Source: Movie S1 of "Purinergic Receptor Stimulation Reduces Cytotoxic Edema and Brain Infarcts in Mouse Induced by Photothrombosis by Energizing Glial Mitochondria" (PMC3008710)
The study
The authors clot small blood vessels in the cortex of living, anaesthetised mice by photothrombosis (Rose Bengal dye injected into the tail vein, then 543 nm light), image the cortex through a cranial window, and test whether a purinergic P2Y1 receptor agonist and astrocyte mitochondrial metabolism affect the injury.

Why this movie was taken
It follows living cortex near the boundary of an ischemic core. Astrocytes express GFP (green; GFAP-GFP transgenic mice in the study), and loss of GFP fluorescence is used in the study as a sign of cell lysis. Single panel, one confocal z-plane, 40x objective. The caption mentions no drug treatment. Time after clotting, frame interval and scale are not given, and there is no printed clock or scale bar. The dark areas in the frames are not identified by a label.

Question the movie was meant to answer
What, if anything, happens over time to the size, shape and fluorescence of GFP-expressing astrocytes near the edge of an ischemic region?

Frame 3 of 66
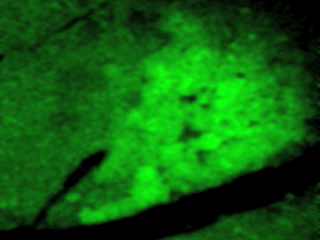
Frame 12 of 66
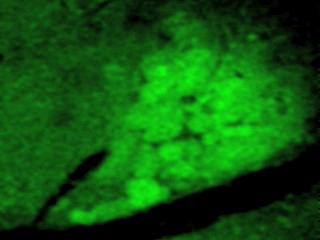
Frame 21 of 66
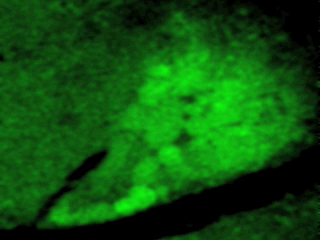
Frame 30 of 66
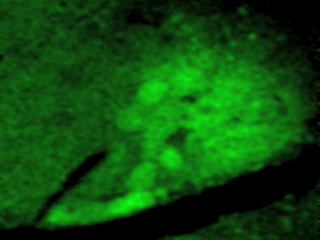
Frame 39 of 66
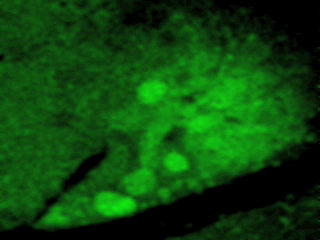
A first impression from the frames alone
Two rounding bodies travel in different directions while the vessel borders stay still. Seen: the bright profile on the vessel wall moves progressively along the wall toward the fork, from about frame 3 to frame 57, while compacting from a lobed strip into an oval. From about frame 17 to 48 the round body near the central gap moves a shorter distance the other way, away from the fork. The margin oval stays almost in place from frame 30 to 48 and the vessel borders barely move. Inference: one lateral drift cannot produce this. Local swelling and collapse could push cells apart, a cell could retract toward a remaining attachment on the vessel, or obliquely oriented cells could be passing through a drifting plane.

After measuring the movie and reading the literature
A few swollen astrocyte bodies shift beside still vessels
At the edge of a small stroke in one living mouse brain, two of six trackable bright astrocyte bodies slid several pixels while nearby vessels and tissue stayed put, but most of the apparent travel along the vessel was a swollen process lengthening, shortening and losing parts rather than a cell moving.

What cannot be tested comes first: there is no depth series, no vessel or endfoot label, no clock and no uninjured movie. The push explanation was tested and came out against: speed does not follow local fluorescence loss (rho -0.09 and 0.05).

The first reader saw two rounding bodies travel in different directions while vessels stayed still. The still frame is sound. Vessel registration varies by 0.2-0.3 px, seven of seven dim tissue patches shift at most 0.65 px, and an imposed shift of 6 and 8 px was recovered approximately. Lateral drift is excluded.

Movement is real but limited. Of six separable bodies tracked over frames 32-47 (one only to 43), two moved more than 5 px at both thresholds: the body near the gap, right and down, and the oval below it, straight down. Both go toward the large vessel, so the directions differ but are not opposed. Three hardly moved. The wall oval's movement depends on the threshold. Over frames 19-48 the gap body moved about 13 px at nearly constant size.

The long journey of the wall profile is mostly change of shape. Between frames 5 and 21 its tip advanced about 27 px and its rear about 11 px. The rear then retracted, and jumped 14 px at 30->31. I first took that jump for a body snapping across, but a rigid shift fits hardly better than no shift (0.82 against 0.78). One lobe dimming as another brightens fits at least as well. The shift at 48->49 fits translation (0.95 against 0.85), but the whole field brightens and several bodies vanish together, suggesting an interrupted recording. Movie S2 shows one process lengthening and shortening on a vessel, captioned as endfoot swelling then shrinking.

Swelling and lysis are the source paper's own result; figures 2, 3, 4, 6, S2 and S6 contain no trajectories. Tissue displacement in ischemic slices is known, though as mass drift with vessels (PMC6305551), and endfoot swelling in vivo is known (PMC6594042). What is left is a small, unequal displacement of two bodies in one field, seen in section. Uneven swelling is my preferred cause (about 0.6), local depth change the main rival (about 0.3). Neither is proved, and the claim does not extend beyond this field.

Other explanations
1. Oblique bodies sectioned by local depth change (about 0.3). FOR: single plane; texture correlation with frames 3-8 falls slowly to 0.54 at lowest beside the small vessel and to 0.72 in left tissue; edematous slices rise in z (PMC6305551); only two bodies move. AGAINST: adjacent-window texture is steady and static patches still correlate 0.77-0.94 between frames 31-35 and 43-47. Movie S2 falls to 0.04-0.2 on the whole-frame test, but mixes refocusing and remodelling, so it is not a clean z control. Local lift is not excluded.
2. Whole-field lateral drift: excluded.
3. At 30->31, loss of one lobe beside brightening of another, or an abrupt non-rigid change, rather than one body moving: now favoured for that step (about 0.6). A rigid shift gains little (0.82 against 0.78); about 31k units dim and 23k brighten close by, and the bright sum falls 16%.
4. Acquisition break: likely at 2->3 and 48->49; no sign at 30->31.
5. Active migration: about 0.03, inference from dying cells and abrupt steps.

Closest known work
PMC3008710 (source, opened): the same movie; swelling, oncosis and endfoot swelling/shrinkage are reported, displacement is not.
PMC6305551 (opened, passages; nearest for displacement): ischemic swelling in rat slices shifts neurons 36 micrometres horizontally and 42 vertically. Same: ischemic edema moves cells. Different: mass drift with vessels in slices; here vessels stay still in vivo and bodies differ.
PMC6594042 (opened, passages; nearest for the wall part): GFP endfeet swell in vivo during spreading depression. Different: transient, cross-sectional area, no lysis or sliding in the passages read.
PMC10216112 (opened, opening passages): cerebellar ischemic tissue swelling and glial shape change; no matching motion in what I read.
PMC9630450 (abstract only): vessel-guided migration of astrocyte progenitors; different biology.
LEFT AS NEW: unequal in-plane displacement of 2 of 6 bodies with vessels fixed, one field.

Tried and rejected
Relocation of one body at 30->31: rigid fit 0.82 against 0.78 for no move, so withdrawn. Speed coupled to local losses: no correlation. First wall kymograph misplaced the wall (redone). Dense optical flow failed in the dark margin. Template tracking of puncta and dark gaps slid or followed changing shape: lower-right punctum -18,-6 px, top punctum -7,-11, lower gap -14. Region registration gives under 0.5 px for the lower right, so these were dropped as controls; the gap body result stands on segmentation too. Automatic segmentation did not return the same set of bodies in every window, so seeds were manual; the small wall body is lost by frame 47. Wall oval displacement depends on threshold. No micrometre conversion: no scale.

